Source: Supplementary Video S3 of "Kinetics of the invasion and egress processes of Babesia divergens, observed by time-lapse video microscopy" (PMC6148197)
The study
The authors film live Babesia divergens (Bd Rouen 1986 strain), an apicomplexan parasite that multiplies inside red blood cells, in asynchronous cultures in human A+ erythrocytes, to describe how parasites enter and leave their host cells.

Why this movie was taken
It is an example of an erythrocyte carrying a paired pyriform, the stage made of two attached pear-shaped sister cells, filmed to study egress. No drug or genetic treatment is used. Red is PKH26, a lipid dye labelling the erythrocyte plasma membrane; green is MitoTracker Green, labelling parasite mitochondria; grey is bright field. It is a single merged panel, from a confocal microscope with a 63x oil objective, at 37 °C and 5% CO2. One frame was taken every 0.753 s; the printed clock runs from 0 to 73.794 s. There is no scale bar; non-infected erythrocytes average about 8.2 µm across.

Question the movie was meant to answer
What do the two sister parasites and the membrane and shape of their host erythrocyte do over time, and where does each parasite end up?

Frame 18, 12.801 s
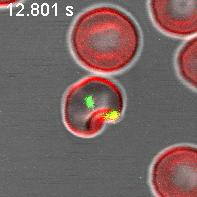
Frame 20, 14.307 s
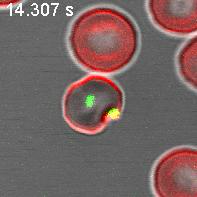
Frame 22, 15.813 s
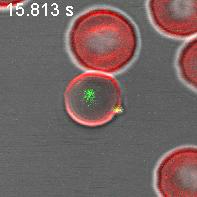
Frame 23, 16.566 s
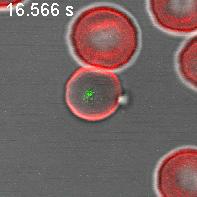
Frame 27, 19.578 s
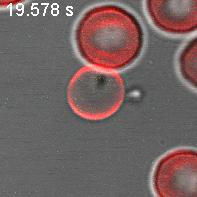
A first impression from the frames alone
Host contrast drains over several seconds, starting before the first sister is clearly out, with no visible hole. Frames: the bright-field halo is nearly full strength at about 12 s, falls stepwise from 12.8 s and is almost gone by 19.6 s, while the neighbour is unchanged. The outer sister is only clearly outside at 16.6 s. Inference: haemoglobin leaks while she is still lodged in the notch. A gradual loss over seconds suits restricted efflux. A rough diffusion estimate (assumed volume about 90 fL, haemoglobin diffusion tens of square micrometres per second) shows that one hole of order 0.1-0.2 µm radius would be enough, below what this section resolves. One small leak around the exiting parasite and many secreted pores are therefore both possible.

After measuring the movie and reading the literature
Host red cell pales before parasite is out
In two of six filmed Babesia exits the host red blood cell began to lose its optical contrast seconds before a parasite was visibly outside, which fits the already published view that the cell becomes leaky just before escape, although two other exits did not show that order.

The question is whether a red cell carrying two sister Babesia parasites loses its contents before the first sister gets out. Nothing in the movie measures absorption, tracer entry or the membrane in depth, so leak and mechanism stay untested; only contrast and position are seen.

In this one cell the timing holds. Host edge contrast is 92% at 12.0 s, 76% at 12.8 s, half at 14.3 s and 7% at 19.6 s, an apparent time constant of 4.4 s. The exiting sister lies in a notch, overlapped by membrane dye, until 15.8 s and is visibly outside at 16.6 s. No gap is resolved.

Several measurements qualify this. The halo first moves inward and brightens until 12.8 s, so it is a poor marker of content; the dark rim is better. The fall pauses at 15-16.6 s. Radius and ring intensity change over the same seconds. Interior brightness gives no clean haemoglobin signal. The neighbour drifts down 8% over the same interval. Shape alone is still unlikely, since a round cell of nearly its starting radius stays pale for over 50 s. But the sister lies on the outer side of a red arc from 9.8 s, so she may have breached the membrane out of plane.

The order before exit is seen in 2 of 6 events. In S13 the cell fades over 12-15 s with both parasites inside, although one touches the edge at 13 s, and they are outside at 16 s. Two events go against it: in S8 the drop falls on the exit frame, and in S2 it starts with the first visible merozoites and runs on for about ten seconds. S11 is equivocal and S4 out of focus.

The source paper reports falling optical density and speculates on haemoglobin release, but its S2 caption and Fig. 6 put the loss after release, and Fig. 3a, from this movie, skips the interval.

The nearest paper, PMC12872469, already gives the order for this species: deformation, rounding with permeabilisation, escape about 1 s later, with a wide spread. Parasites with blocked actin still permeabilise the cell without escaping (preprint). That is the first reader's proposed actin test, and it leans towards secreted lytic factors; this movie cannot separate one leak from many pores.

So the finding is real in timing for this cell, plausible in meaning, and an instance of a known step. What is left is one decay time and a hint of variable order. Interest is low.

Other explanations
1. Shape, height or focus change alone, no content loss: about 8%. For: the halo moves and brightens before it fades, and radius and ring intensity change from f14; S11 shows contrast rising through defocus. Against: contrast stays low for over 50 s in a round cell of nearly the starting ring radius (about 23 versus 25 px) while the neighbour keeps most of its contrast.
2. The sister had already breached the membrane, out of plane, by 12-13 s and contents left through her hole: about 35%. For: the red arc lies on her inner side from f14 and she sits in an open notch in f18-21; S8 and S2 lose contrast with or after exit. Against: PKH26 overlaps her to f22; S13 fades with both parasites inside.
3. One small leak versus many pores: cannot tell. V/4Da with V 90 fL, D 20-60 um2/s and tau 4.4 s gives a radius of order 0.1-0.3 um for one hole, but assumes a contrast tau equals a concentration tau and no pressure-driven flow (inference). Slightly earlier fading of lower-left sectors is confounded by tilt and focus. The cytochalasin result elsewhere leans towards secreted factors.
4. Bleaching or stage focus drift: under 5%. The neighbour falls 8% in SD in f14-27.

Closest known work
Nearest: PMC12872469 (Nat Microbiol 2026; passages opened, checks, figures and videos not viewed): B. divergens deforms the erythrocyte, the cell rounds with permeabilisation (2.6 +/- 3 s, n=17), then the parasite escapes (1 +/- 2.4 s, n=28); cytochalasin D blocks escape but not permeabilisation (phalloidin entry). Same: species, order, rounding, shrinkage, time scale. Differs: egress chemically induced, read by rounding and phalloidin; no contrast decay curve in the passages read. PMC10002801 (its preprint, passages opened): same. PMC6148197 (source, opened): density loss during or after egress. PMC5612957 (abstract only): malaria parasites perforate the erythrocyte shortly before egress. PMC7522308 (abstract only): review of perforin-like proteins. Left as new: only a contrast decay time for one untreated cell and a hint of variable order across six events.

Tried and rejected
Watershed segmentation failed, replaced by ring-aligned radial profiles. Halo peak rejected as a content readout because it rises before it falls. Interior mean and median too noisy for absorption. Sigmoid fit to the rim did not converge; the SD sigmoid (midpoint 15.2 s, 10-90% width 9.3 s) was kept only as a description. Sector test for a local leak inconclusive. Ring fits in S8 f15-16 failed; rising contrast in S11 f16-17 is defocus, not content; the S13 SD bump at f17 (5.0) coincides with the parasites on the edge. S4 unusable because of focus.

